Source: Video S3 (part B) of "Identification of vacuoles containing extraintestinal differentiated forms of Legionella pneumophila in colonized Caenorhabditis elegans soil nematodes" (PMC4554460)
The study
The authors feed the bacterium Legionella pneumophila to the soil nematode Caenorhabditis elegans and use live light microscopy and electron microscopy to ask where in the worm the bacteria are found and in what form. Freshwater protozoa are the bacterium's known natural hosts.

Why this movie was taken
It is a reference from a protozoan host, for comparison with the nematode. It shows one live Acanthamoeba castellanii cell infected with L. pneumophila strain Lp02 thyA comp (carrying a plasmid that supplies thymidine) and kept for 96 h at 25°C. Single-panel greyscale differential interference contrast (DIC); no fluorescent marker. "LCV" means Legionella-containing vacuole, a membrane compartment holding the bacteria; the label is printed beside it. Scale bar 2 µm. Frame interval and total duration are not stated.

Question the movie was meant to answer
What do the contents of the labelled vacuole look like, and how do they behave compared with the rest of the cell's contents?

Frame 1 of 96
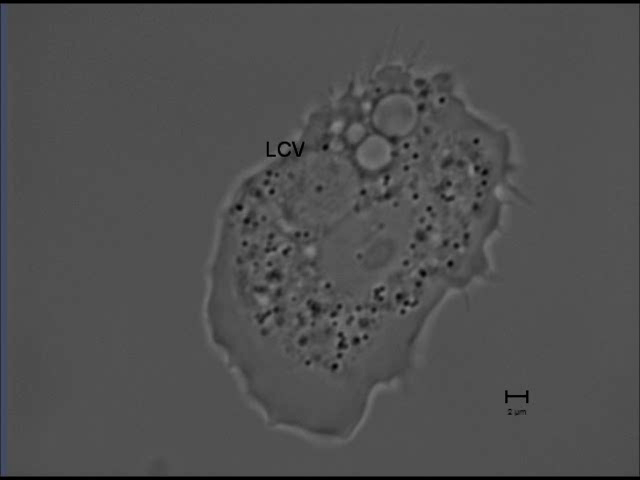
This is a living *Acanthamoeba castellanii* trophozoite, an amoeba that crawls by actin-driven extension of its clear cortex and feeds by phagocytosis. Bacteria it engulfs are normally delivered to lysosomes and digested. From other work, *Legionella* escapes this by injecting effector proteins through its Dot/Icm secretion system, which divert ER-derived vesicles to its vacuole and make it a place to replicate. The plasmid-supplied thymidine function should let this strain grow without added thymidine. The movie asks what fills that vacuole after 96 h, and whether its contents move with the host cytoplasm or on their own.

The host still looks intact and polarised. It spreads a broad, organelle-free lamella at one end, which is probably the leading edge, and bears thin spiky acanthopodia at the opposite end and along one flank. Dark granules, probably lipid droplets and lysosome-related bodies, crowd the endoplasm around a smooth pale region with an oval body, most likely the nucleus and its nucleolus. Clear round vacuoles cluster toward the spiky end; one may be the contractile vacuole.

The LCV, roughly 6–7 µm across, lies against the nucleus and largely excludes granules. Its finely mottled content fits packed bacteria, though single rods are not resolved and one still frame cannot show motion.

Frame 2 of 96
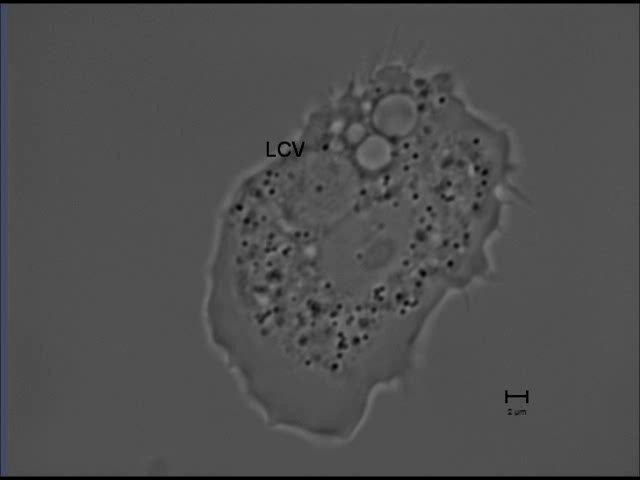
The amoeba and its bacterial vacuole show no change between these two frames, and this says nothing about how active either one is. The lamella margin, the spiky acanthopodia, the clear vacuoles and the endoplasmic granules all coincide exactly, and so does the finest mottle of the LCV, including the one dark granule that lies over or within it. So complete a match, even in the granules of a living cell, suggests that the same image is simply shown twice.

This stillness therefore does not mean that the host has stalled or that the bacteria are immobile. Bacteria swimming or jostling quickly inside the vacuole would be expected to reshuffle its fine texture sooner than the host crawls or its granules regroup, so the comparison between LCV and cytoplasm needs a new image.

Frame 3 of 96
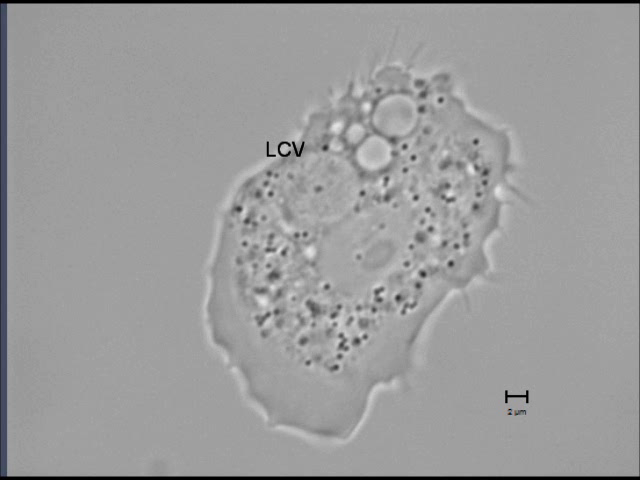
The amoeba holds its shape and the bacterial vacuole stays in place against the nucleus, with no sign of swelling or rupture. The lamella edge, acanthopodia and clear vacuoles coincide with their earlier positions, so neither crawling nor contractile-vacuole emptying shows in this interval. A few endoplasmic granules seem to have shifted by a small fraction of a micrometre in differing directions. That would fit local jostling by thermal motion or short motor-driven steps rather than streaming, but one pair of frames cannot establish it.

The LCV's content now reads as a finer, denser speckle, which supports a lumen crowded with bacteria-sized bodies rather than clear fluid like that in the neighbouring vacuoles. The whole picture brightened at this step, so the sharper speckle cannot be taken as bacterial movement. The dimmer image also makes the apparent stillness noted earlier weaker evidence about the vacuole's fine texture.

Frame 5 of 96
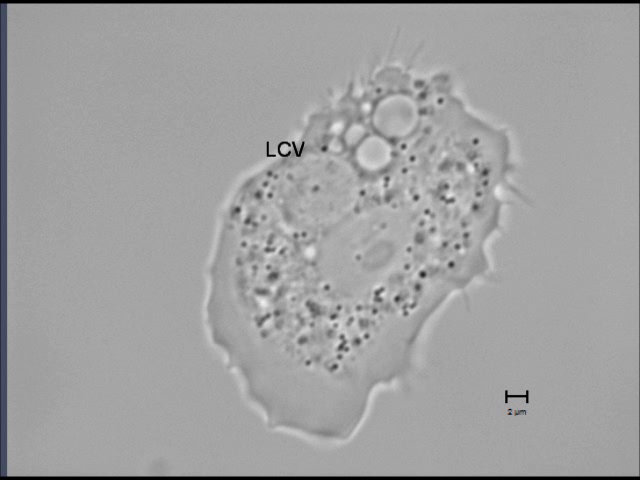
The host's endoplasm is stirring on a sub-micrometre scale while the cell body stays put. Granules beside the nucleus and in the crowded endoplasm have regrouped by roughly 0.1-0.5 µm in differing directions, whereas the nucleolus, clear vacuoles and lamella margin hold their places. This strengthens the earlier reading of local jostling, by thermal motion, short motor-driven steps or both, over bulk streaming.

Within the LCV, the fine speckle has rearranged and a few darker specks now show in the half nearest the clear vacuoles, while its outline is unchanged. The content is therefore probably mobile inside a stable membrane, as expected of loosely packed bacteria, although a slight focus change could also alter such faint texture. Single rods and their paths remain unresolved, so swimming cannot be told from passive jostling.

The rearrangement appeared in one step after no visible change, so the movie may repeat images, and the stillness noted at frame 2 says little about motility.

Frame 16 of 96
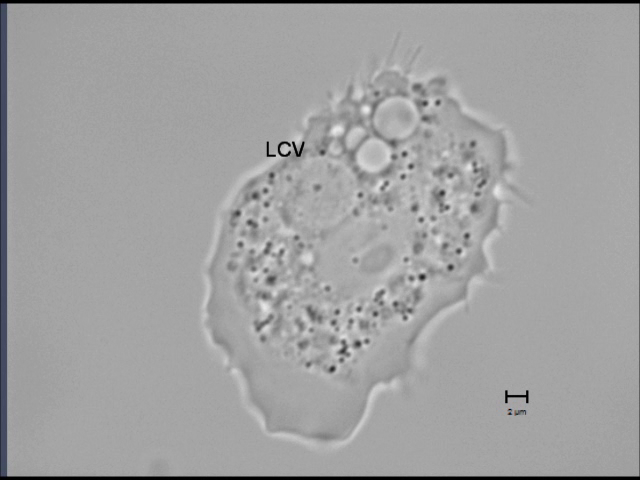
The amoeba begins to creep toward its broad lamella while also reshaping one flank. One corner of the lamella advances about 0.6 µm, the spiky end draws in slightly, and the nucleolus and clear vacuoles drift 0.2-0.3 µm the same way. The flank beside the nucleus pushes out gradually, by up to about 0.8 µm, widening the granule-free rim. Actin assembly under the membrane is the probable cause at both sites. Endoplasmic granules again regroup in differing directions, most by a few tenths of a micrometre and a few by up to 1 µm, in small successive steps, which supports individual jostling over streaming.

The LCV's fine speckle is rearranged in every new image, losing about half of its pattern each time, whereas fields of host granules keep about nine-tenths of theirs. When an image is merely repeated the speckle stays unchanged, so compression does not explain the flicker. The content therefore moves faster than the host granules, as many small bacteria in a fluid lumen would, and the frame 5 reading is strengthened.

The dark granule over or within the LCV makes short excursions but ends within about 0.2 µm of its start.

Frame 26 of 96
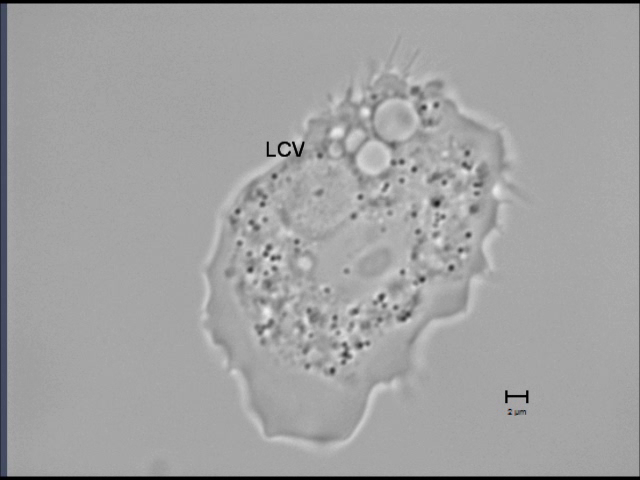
The host's endoplasm now shows a small shared drift as well as granule jostling. The nucleolus, the small clear vacuole beside the nucleus and the dark granule over or within the LCV all move roughly 0.3-0.6 µm toward the broad lamella, and the clear vacuoles about 0.2 µm, while the margin there advances 0.2-0.4 µm. The flank beside the nucleus keeps pushing out, its notch filling by about another 1 µm into an angular corner. Local cortical actin assembly and contraction probably reshape this side while the whole cell creeps slowly forward, though the movie cannot show the force.

One granule near the nucleolus travels about 1.2 µm in a consistent direction over several images. That exceeds the shared drift, so motor transport is possible, although diffusion could also do it. In other *A. castellanii* cells granule motion is more persistent than diffusion and depends strongly on myosin II (PMC5155589).

The LCV keeps its size and outline. Its dark granule moves about as far as its surroundings, so it may simply be carried with them. The fine mottle around it still loses more than half of its pattern in each new image while the nucleolus beside it stays sharp and unchanged, so a focus change is an unlikely cause. The clear vacuoles neither fill nor empty visibly.

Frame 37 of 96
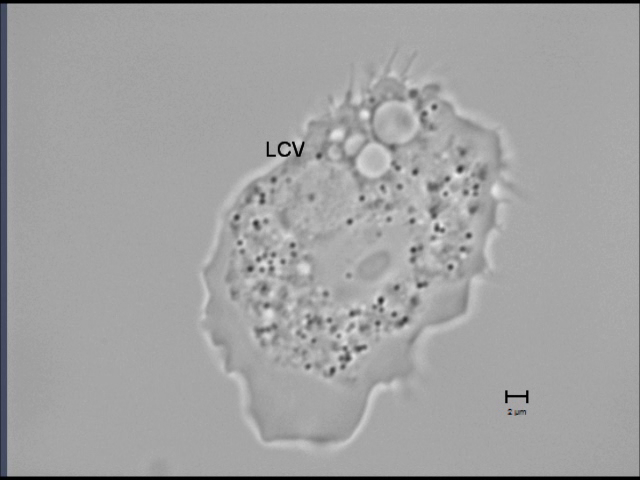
The amoeba keeps creeping slowly while its endoplasm stirs. The flank beside the nucleus almost stops advancing, but one corner of the broad lamella gains about 0.5 µm and the spiky end draws in by about 0.3 µm, so the flank protrudes in bouts on top of a steadier movement of the whole cell. The nucleolus, the small vacuole beside the nucleus and the large clear vacuoles drift 0.2-0.5 µm toward the lamella. A cluster of granules on the LCV side of the endoplasm loosens into separate bodies, which again fits individual jostling better than streaming.

The dark granule over or within the LCV moves about 0.8 µm, mainly sideways toward the nearby cell edge, in small successive steps, while the LCV outline stays almost fixed. The frame 26 reading that it is simply carried with its surroundings is therefore weakened. It could be moving inside the lumen, or be a host granule passing above or below the vacuole.

The LCV content stays evenly mottled, unlike the optically clear neighbouring vacuoles, and its speckle keeps rearranging from image to image faster than the host granules do. Bacterial crowding remains the likely explanation, but no individual bacterium can be followed.

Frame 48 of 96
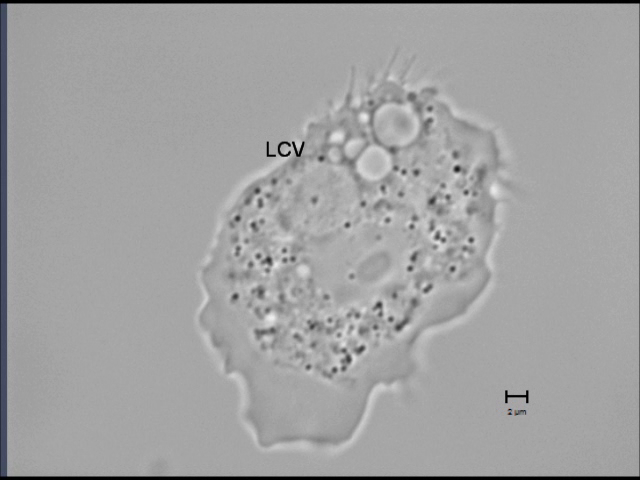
The amoeba starts another local protrusion on the flank beside the nucleus. The recess there fills progressively by about 1-1.2 µm and its angular corner becomes a smooth, granule-free lobe, so the pause at frame 37 was temporary. Renewed actin assembly under this membrane is the probable cause. The slow creep goes on beneath it: one corner of the lamella gains about 0.3 µm, the margin near the spiky end draws in by 0.3-0.4 µm, and the clear vacuoles shift about 0.25 µm toward the lamella without changing size, so no contractile discharge shows. Endoplasmic granules keep regrouping individually, with no common stream.

The LCV stays intact and about as large, its border toward the nucleus now crisper, perhaps from a small focus change. Its dark granule moves back inward by about 0.4 µm, partly undoing its sideways move. That reversal favours jostling over directed transport, whether it lies inside or over the vacuole. The surrounding mottle shows no streaming or swirling, yet it is reshuffled in each new image while the nucleolus and clear vacuoles hold their pattern. Small bodies jostling in place fit this better than a packed, rigid mass.

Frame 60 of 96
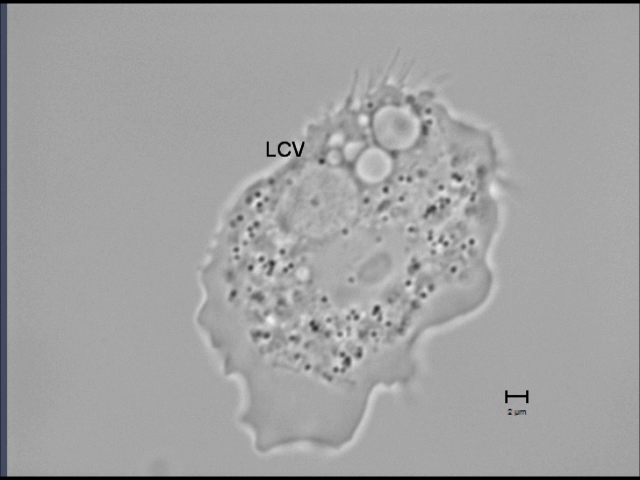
The amoeba settles again after its latest bout of flank protrusion. The new granule-free lobe beside the nucleus rounds out by about 0.5 µm and then stops, while a corner of the broad lamella gains about 0.3 µm and the clear vacuoles shift about 0.2 µm toward it. Actin activity on the flank thus comes in bouts, and the cell's forward creep continues slowly.

The endoplasm keeps mixing. Granules on both sides of the nucleus regroup individually, and a short row near the lobe breaks up late in the interval, whereas the nucleolus hardly moves. The clear vacuoles stay at nearly constant size, so fluid discharge again does not show.

The LCV keeps its size and its granule-poor interior. Its dark granule shifts only about 0.2 µm, roughly with the nearby vacuoles, so its earlier sideways excursion did not continue. The lumen's fine speckle still loses more than half of its pattern from one new image to the next, whereas host granule fields keep about nine-tenths. No single body or group can be followed, so the movie shows fast small-scale motion without telling thermal jostling of bacteria from weak swimming.

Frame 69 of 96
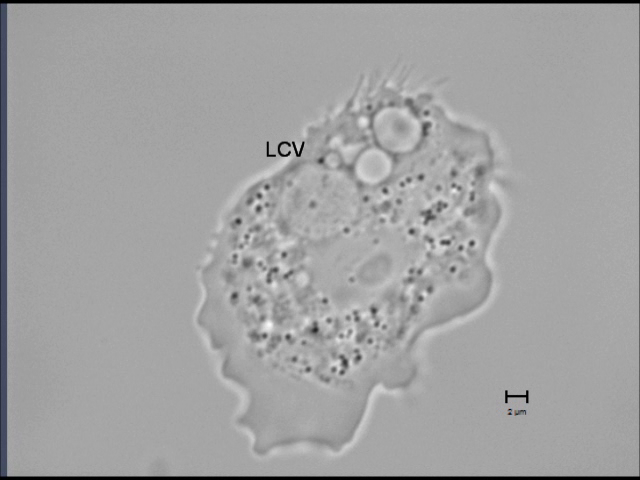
Two of the small clear vacuoles between the LCV and the large ones open into each other. The dark boundary that had kept them apart gives way right at the start of the interval; a clear neck joins them within two or three images and stays open, and their contents become equally bright. The lower one changes from an oval to a wedge pressed between its neighbours. This is most likely membrane fusion between endocytic vacuoles or parts of the contractile-vacuole system, although one vacuole sliding over the other could look similar. A third small round vacuole beside them and both large vacuoles stay separate, and the large ones keep their size.

The amoeba goes on creeping and reshaping its edge. The margin below the flank acanthopodia bulges out by roughly 0.5 µm, and a ragged edge between the recessed flank and the broad lamella rounds into a small lobe, probably through local actin assembly. The spikes at the opposite end look shorter and fainter, through retraction or tilting out of focus. Endoplasmic granules regroup individually, and the small vacuole beside the nucleus moves about 0.5 µm toward the lamella while the nucleolus nearly holds still.

The LCV remains intact. Its dark granule shifts only about 0.3 µm, several faint dark specks become clearer around it, and the mottle keeps rearranging in every new image.

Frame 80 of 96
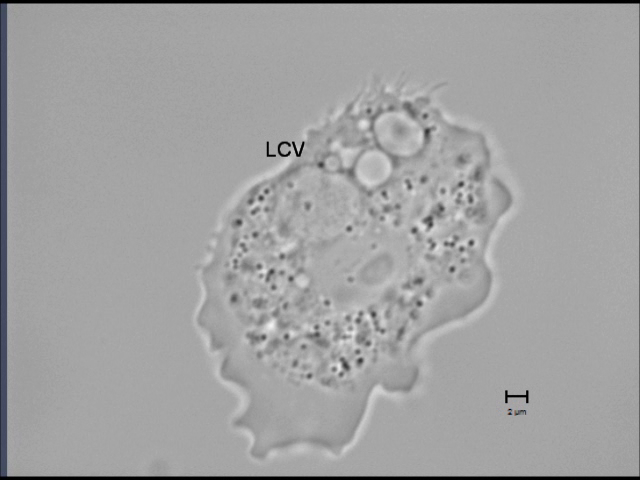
The amoeba now throws out a new protrusion from the flank where acanthopodia stood at frame 69. A clear, granule-free lobe emerges there, advances by nearly 1 µm around the middle of the interval, then slows with a blunt point, while the spikes at that site disappear. Local actin assembly has probably swept the spikes into the new lobe, though they may instead have retracted. The spiky end keeps drawing in, and the broad lamella gains little. Granules behind the lobe do not clearly become denser, so no flow into it is shown, and those elsewhere still regroup individually.

The clear vacuoles shift 0.2-0.3 µm toward the lamella. The larger becomes more oval at nearly the same area, which suggests squeezing rather than emptying. The two small vacuoles that opened into each other stay joined by a clear neck, as expected after fusion, while the round one beside them remains separate.

The LCV stays intact and mottled. Its dark granule moves about 0.5 µm toward the nearby cell edge, again reversing its recent direction, as jostling would. The faint specks around it fade, so they came and went. The rest of the speckle still turns over from image to image, faster than the host granules rearrange.

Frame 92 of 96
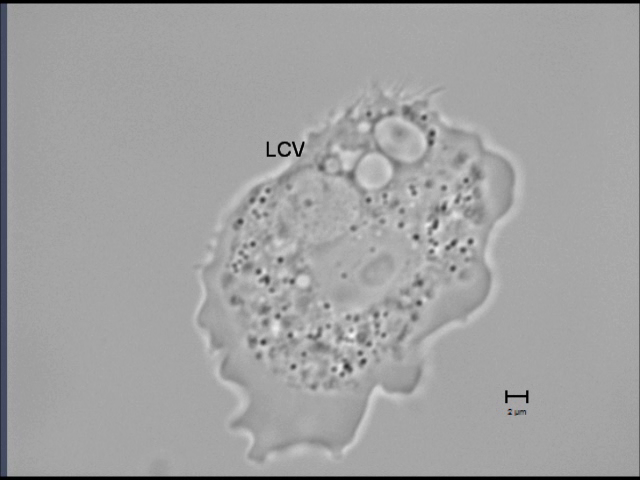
The amoeba widens its newest flank lobe rather than pushing it farther out. The narrow lobe first rounds, then spreads 2-2.5 µm along the margin toward the spiky end, mostly around the middle of the interval, and becomes a broad, clear cap, while its tip gains only about 0.3 µm. The slowing seen at frame 80 was therefore not the end of this bout. Actin assembly probably continues along the neighbouring cortex, although pressure-driven blebbing could give a similar smooth, granule-free lobe.

The spiky end draws in by up to about 0.8 µm, and the larger clear vacuole shifts about 0.4 µm toward the lamella and tilts at nearly constant size. This fits rear contraction squeezing the contents, but the lamella gains only a few tenths of a micrometre. Endoplasmic granules regroup individually, and those beside the larger vacuole spread into a row.

The LCV stays intact and finely mottled. Its dark granule moves only about 0.3 µm, so the latest move toward the cell edge did not continue. The speckle keeps less than half of its pattern from one new image to the next, so the small bodies in the lumen still move faster than the host granules. Whether they swim or are only jostled remains open.

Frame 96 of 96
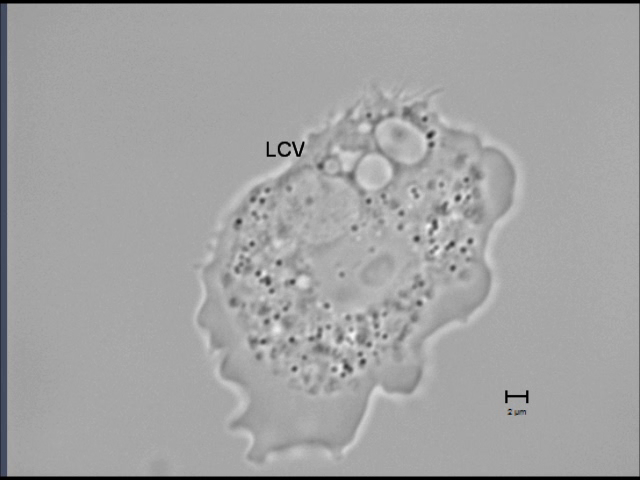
The amoeba ends the movie nearly at rest: its newest flank lobe keeps its width and gains no more than about 0.1 µm, so this bout of cortical protrusion has paused, at least over this short interval. The endoplasm still stirs, because individual granules near the nucleus and beside the larger clear vacuole shift by 0.2-0.4 µm in differing directions while the nucleolus and vacuoles nearly hold their places. This again fits thermal jostling or short motor-driven steps, without streaming.

The LCV remains intact beside the nucleus, and its dark granule moves only 0.2-0.3 µm, no farther than the host granules. Around it the fine speckle is again replaced to about half in each new image, although the nucleolus and the clear vacuoles keep theirs almost entirely. The mottled, granule-poor lumen has thus kept a stable outline throughout, while its small contents were always in motion. That is consistent with a durable, fluid-filled compartment crowded with mobile *Legionella*. The movie shows no vacuole rupture and no directed swimming path, and it cannot establish whether the bacteria are still replicating.

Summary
In its protozoan host, *Legionella* is known to replicate in a vacuole kept away from lysosomes (PMC5840211). This amoeba stays alive and active around an intact LCV about 7 µm across. Frame interval is unstated, so times are frame numbers; most images are shown twice, giving about 50 distinct ones.

The cell creeps slowly throughout. From frame 5 to 96 the spiky end draws in by 2-2.4 µm and the lamella advances 0.6-2.7 µm, most at one corner, so its edge becomes concave. The clear vacuoles shift 1.7-1.9 µm the same way, the nucleolus about 1.3 µm and the LCV about 1.1 µm. On top of this the flank protrudes in bouts, probably by actin assembly or blebbing: one lobe grows by frames 16-26 and 37-60, and another emerges near 75 and widens by 92. Two small clear vacuoles open into each other at frames 60-63 and stay joined. Endoplasmic granules regroup individually, without streaming; in other *A. castellanii* cells such motion depends strongly on myosin II (PMC5155589).

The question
The movie answers it in large part. The LCV holds a finely mottled, granule-poor content, unlike the clear neighbouring vacuoles or the granular endoplasm (frames 5, 37, 69). Crowded bacteria probably make this texture, but single cells and their shape are not resolved.

The content moves faster than the rest of the cell. From one distinct image to the next the LCV speckle keeps about 0.4 of its pattern (as a correlation), host granule fields about 0.9, and the nucleolus and clear vacuole about 0.97. Host granules take roughly five to eight images to change as much as the LCV does in one. Repeated images show no such change, and the granules and cytoplasm of the uninfected cell behave like the host granules here, so compression or focus is an unlikely cause. The vacuole itself keeps its outline and drifts with the cell. Its dark granule wanders a few tenths of a micrometre at a time and reverses (frames 37, 48, 80), but may lie over the vacuole. No swimming path or swirl is seen, so thermal jostling in a fluid lumen and flagellar motility, which *Legionella* acquires late in infection (PMC5955191), remain open.

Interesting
1. The LCV lumen is livelier than the cytoplasm around it (all intervals). It may be more fluid than the crowded endoplasm, or the bacteria may move themselves. Confidence in the difference is high, in its cause low. Record at high frame rate with fluorescent bacteria, and compare live with immobile bacteria and inert beads in vacuoles.

2. Two small vacuoles join near frame 61, while neither large vacuole discharges; the larger becomes oval at nearly constant area (frames 69, 96). They could be endocytic vacuoles or parts of the contractile system. Confidence is fairly high for fusion, low on identity. Record timed movies with fluid-phase dextran and an osmotic shift.

3. Smooth, organelle-free lobes replace flank spikes (frames 69-96) while the lamella edge hollows between two points. The cell may switch protrusion type while adhesions pin its front. Confidence in the shapes is high, in the mechanism low. Image F-actin and contacts, inhibit Arp2/3 or myosin II, and compare uninfected cells.

